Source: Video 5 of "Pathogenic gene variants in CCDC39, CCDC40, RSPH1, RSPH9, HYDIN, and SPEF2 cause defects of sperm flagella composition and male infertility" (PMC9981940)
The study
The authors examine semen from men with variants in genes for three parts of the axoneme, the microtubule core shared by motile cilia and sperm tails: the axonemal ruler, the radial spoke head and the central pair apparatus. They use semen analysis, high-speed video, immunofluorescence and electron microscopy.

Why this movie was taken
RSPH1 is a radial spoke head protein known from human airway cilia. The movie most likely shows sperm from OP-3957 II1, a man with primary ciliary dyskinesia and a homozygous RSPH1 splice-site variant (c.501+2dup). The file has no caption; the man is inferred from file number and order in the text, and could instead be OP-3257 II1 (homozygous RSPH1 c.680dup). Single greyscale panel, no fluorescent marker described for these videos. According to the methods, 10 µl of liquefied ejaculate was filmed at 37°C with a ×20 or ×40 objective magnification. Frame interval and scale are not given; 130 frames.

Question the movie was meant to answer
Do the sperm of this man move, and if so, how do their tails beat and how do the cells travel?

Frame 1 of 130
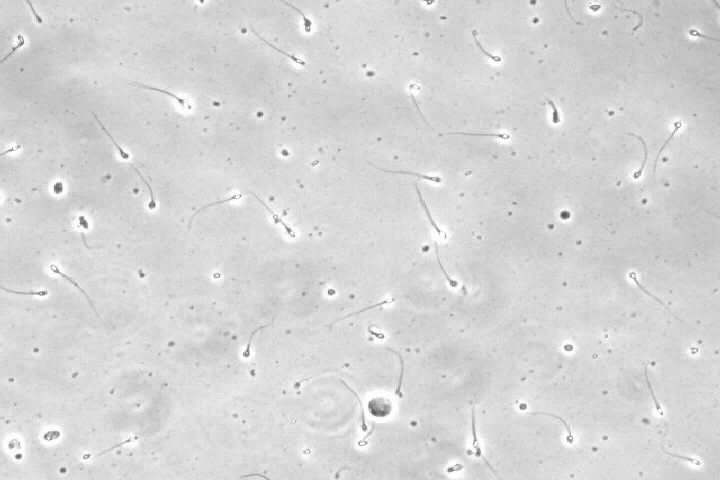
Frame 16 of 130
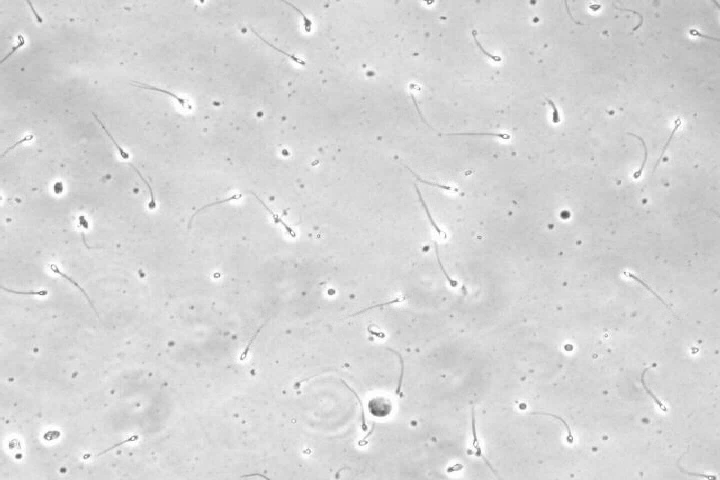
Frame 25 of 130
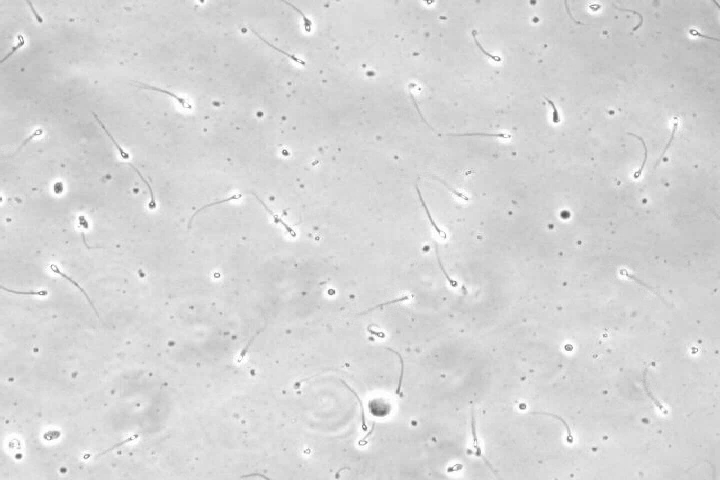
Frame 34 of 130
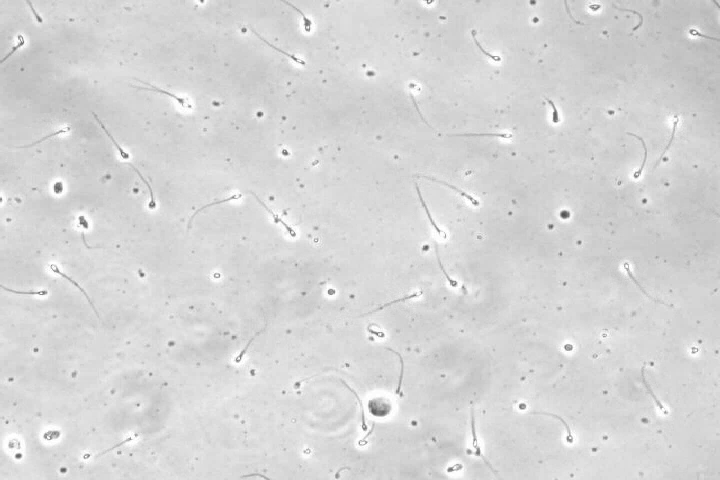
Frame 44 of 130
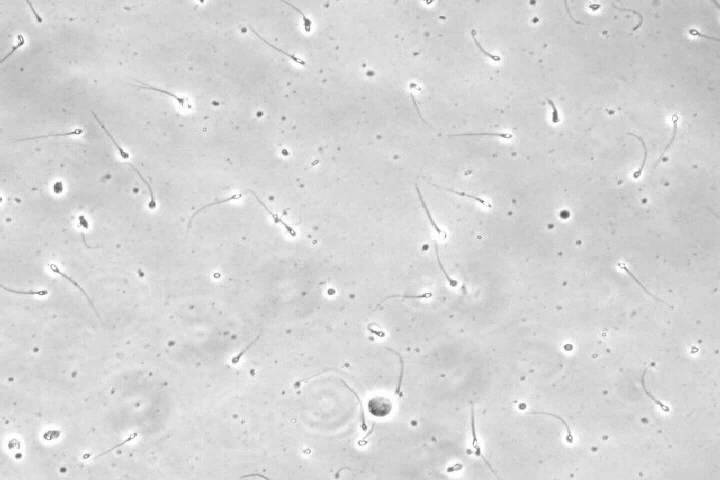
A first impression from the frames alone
A slow creeper travels in a staircase, with its heading alternating about every 20 frames. The notes call this cell weakly progressive with a swinging head. Followed through the whole movie, its path looks ordered. It moves mainly sideways at about 37-56, 78-93 and 118-130, and mainly upward at about 26-37, 59-75 and 96-115, with a full cycle of roughly 38-40 frames. The head tends to look round in the upward legs and narrow in several sideways legs. Average progress stays nearly constant. This suggests one slow oscillator that couples heading, tail bow and rolling, rather than random loss of thrust. The cycle is about eight times slower than in the swimmer above the folded-tail cell. Slow alternation of dynein activity between sides is a possible cause, and a slow roll of a cell with a fixed curve would look similar. Positions were judged by eye from sampled frames.

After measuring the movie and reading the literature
Slow sperm staircase is probably slow body rolling
One slow sperm from a man with a probable RSPH1 variant travels in a regular staircase, most likely because a bent cell slowly rolls about its long axis while a faster, small tail movement pushes it forward.

What is missing comes first. The frame rate is unknown, depth was not recorded and no control could be used, so neither a helix nor an RSPH1 effect can be tested. The pattern was found in one cell, over three and a half cycles, and in none of eight cells in the other RSPH1 movie.

That one creeping sperm does travel in a staircase. Tracked in every frame, its head alternates between sideways and upward legs. Its sideways displacement has one period of 36.7 frames, holding about four fifths of the variance; none of 500 noise surrogates reached it. Drift and a nearly immotile cell show no comparable motion.

Any swimming sperm swings its head at each beat, so an ordinary slow beat was the first alternative. Three measurements favour a slow roll instead. Head and tail swing in opposite directions with almost the same timing from 20 to 44 pixels down the tail, as a bent rod turning about its axis would. The head's appearance repeats at the full and the half period above noise, and two of its components stay about a quarter cycle apart early and late in the movie, as if its views go round a loop. The cell gains about 14 pixels per cycle, whereas a rough force estimate for a beat of that amplitude gives 1 to 4. Something faster probably pushes it, and a fast tail wiggle well above that of immotile tails is visible.

Other measurements count against this reading. Wiggle size varies at half the slow period only when that period is set beforehand (p 0.016 and 0.027); a free search gives p 0.22. Simple head-width measures are not significant. The tangent angle reverses between near and far tail, which a slow bend could also give. Rotation and rocking are hard to separate in two dimensions.

The first reader offered slow dynein alternation, with a slow roll of a curved cell as look-alike. The roll is favoured at about 70%; dynein activity is not visible here.

The source paper reports slow-progressive and non-progressive sperm in both RSPH1 men; no path analysis was found in its text, Figures 4 and 5 or DataSheet1. The geometry is known: human sperm rotate their wiggling plane slowly by whole-cell rolling, static curvature with rotation gives helical progress in simulations, and rolling lets asymmetrically beating bovine sperm progress. What remains is one more case of a known kind. High-frame-rate, multi-focal recordings of RSPH1 and control sperm would show whether the roll-to-beat ratio differs.

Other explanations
(a) A slow planar beat, or alternating dynein activity between sides, as the one oscillator (first reader's leading cause). For: tail angle and path share the period; tangent angle reverses between near and far tail. Against: little travelling phase in displacement, low expected thrust, separate fast wiggle, looping head views. About 17%. Dynein activity itself is not testable in this movie.
(b) Stroboscopic alias of a fast regular beat. For: unknown frame rate, and neighbours show poorly sampled 4.5-7 frame components. Against: an alias should keep a travelling-wave phase along the tail, and a smooth slow path carries separate irregular wiggle. About 6%.
(c) Rocking, or repeated contact with the glass. For: no depth data. Against: quarter-cycle offset of head views. About 6%.
(d) Drift, tracking noise or random turning: rejected. About 1%.

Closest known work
Nearest: PMC8249298 (passages opened): human sperm by holography; the plane of head wiggling slowly rotates around the averaged path (twisted ribbon) because the whole cell rolls; in general 3D beats give helical paths. Same: slow roll plus faster wiggle. Differs: near-straight averaged path at 49 µm/s, no RSPH1 variant in the passages read. Left as new: only an example in a slow sperm from a probable RSPH1 man.
PMC11809349 (passages opened): simulations; asymmetric beats, including static curvatures, plus rotation give progressive helical paths, large when the out-of-plane part is small. No patient sperm.
PMC8387022 (passages opened): bovine; rolling lets asymmetrically beating sperm progress; infrequent rolling redirects paths.
PMC4354980 (passages opened): mouse; rolling in step with the beat gives alternating lateral excursions on a straight mean path.
PMC10729817 (passages opened): human heads rotate in one direction; 2D views cannot easily tell rotation from oscillation, which limits my reading.
PMC10721216 (passages opened): LRRC23 radial spoke mouse sperm; tails vibrate rather than beat normally; no slow roll in passages read.
PMC9257073 (search abstract only): RSPH4A men; not opened.

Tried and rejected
Head width, dark mass and width/length: no significant peak. Single fast beat period in the creeper: none (high-passed peak fraction 0.07-0.14). Fast-wiggle modulation with free period: not significant (p 0.22). Drift and tracker noise. Other cells of this movie: the top-right cell has a trend at the 60-frame search limit, too few cycles; bottom-right has a 15-frame component; two faster swimmers have weak 4.5-7 frame components; upper-left was not tracked. The 'eight times slower' ratio fits 36.7/4.5 frames, but the 4.5-frame peak is weak (fraction 0.26) and may be undersampled, and it probably compares a roll with a beat.

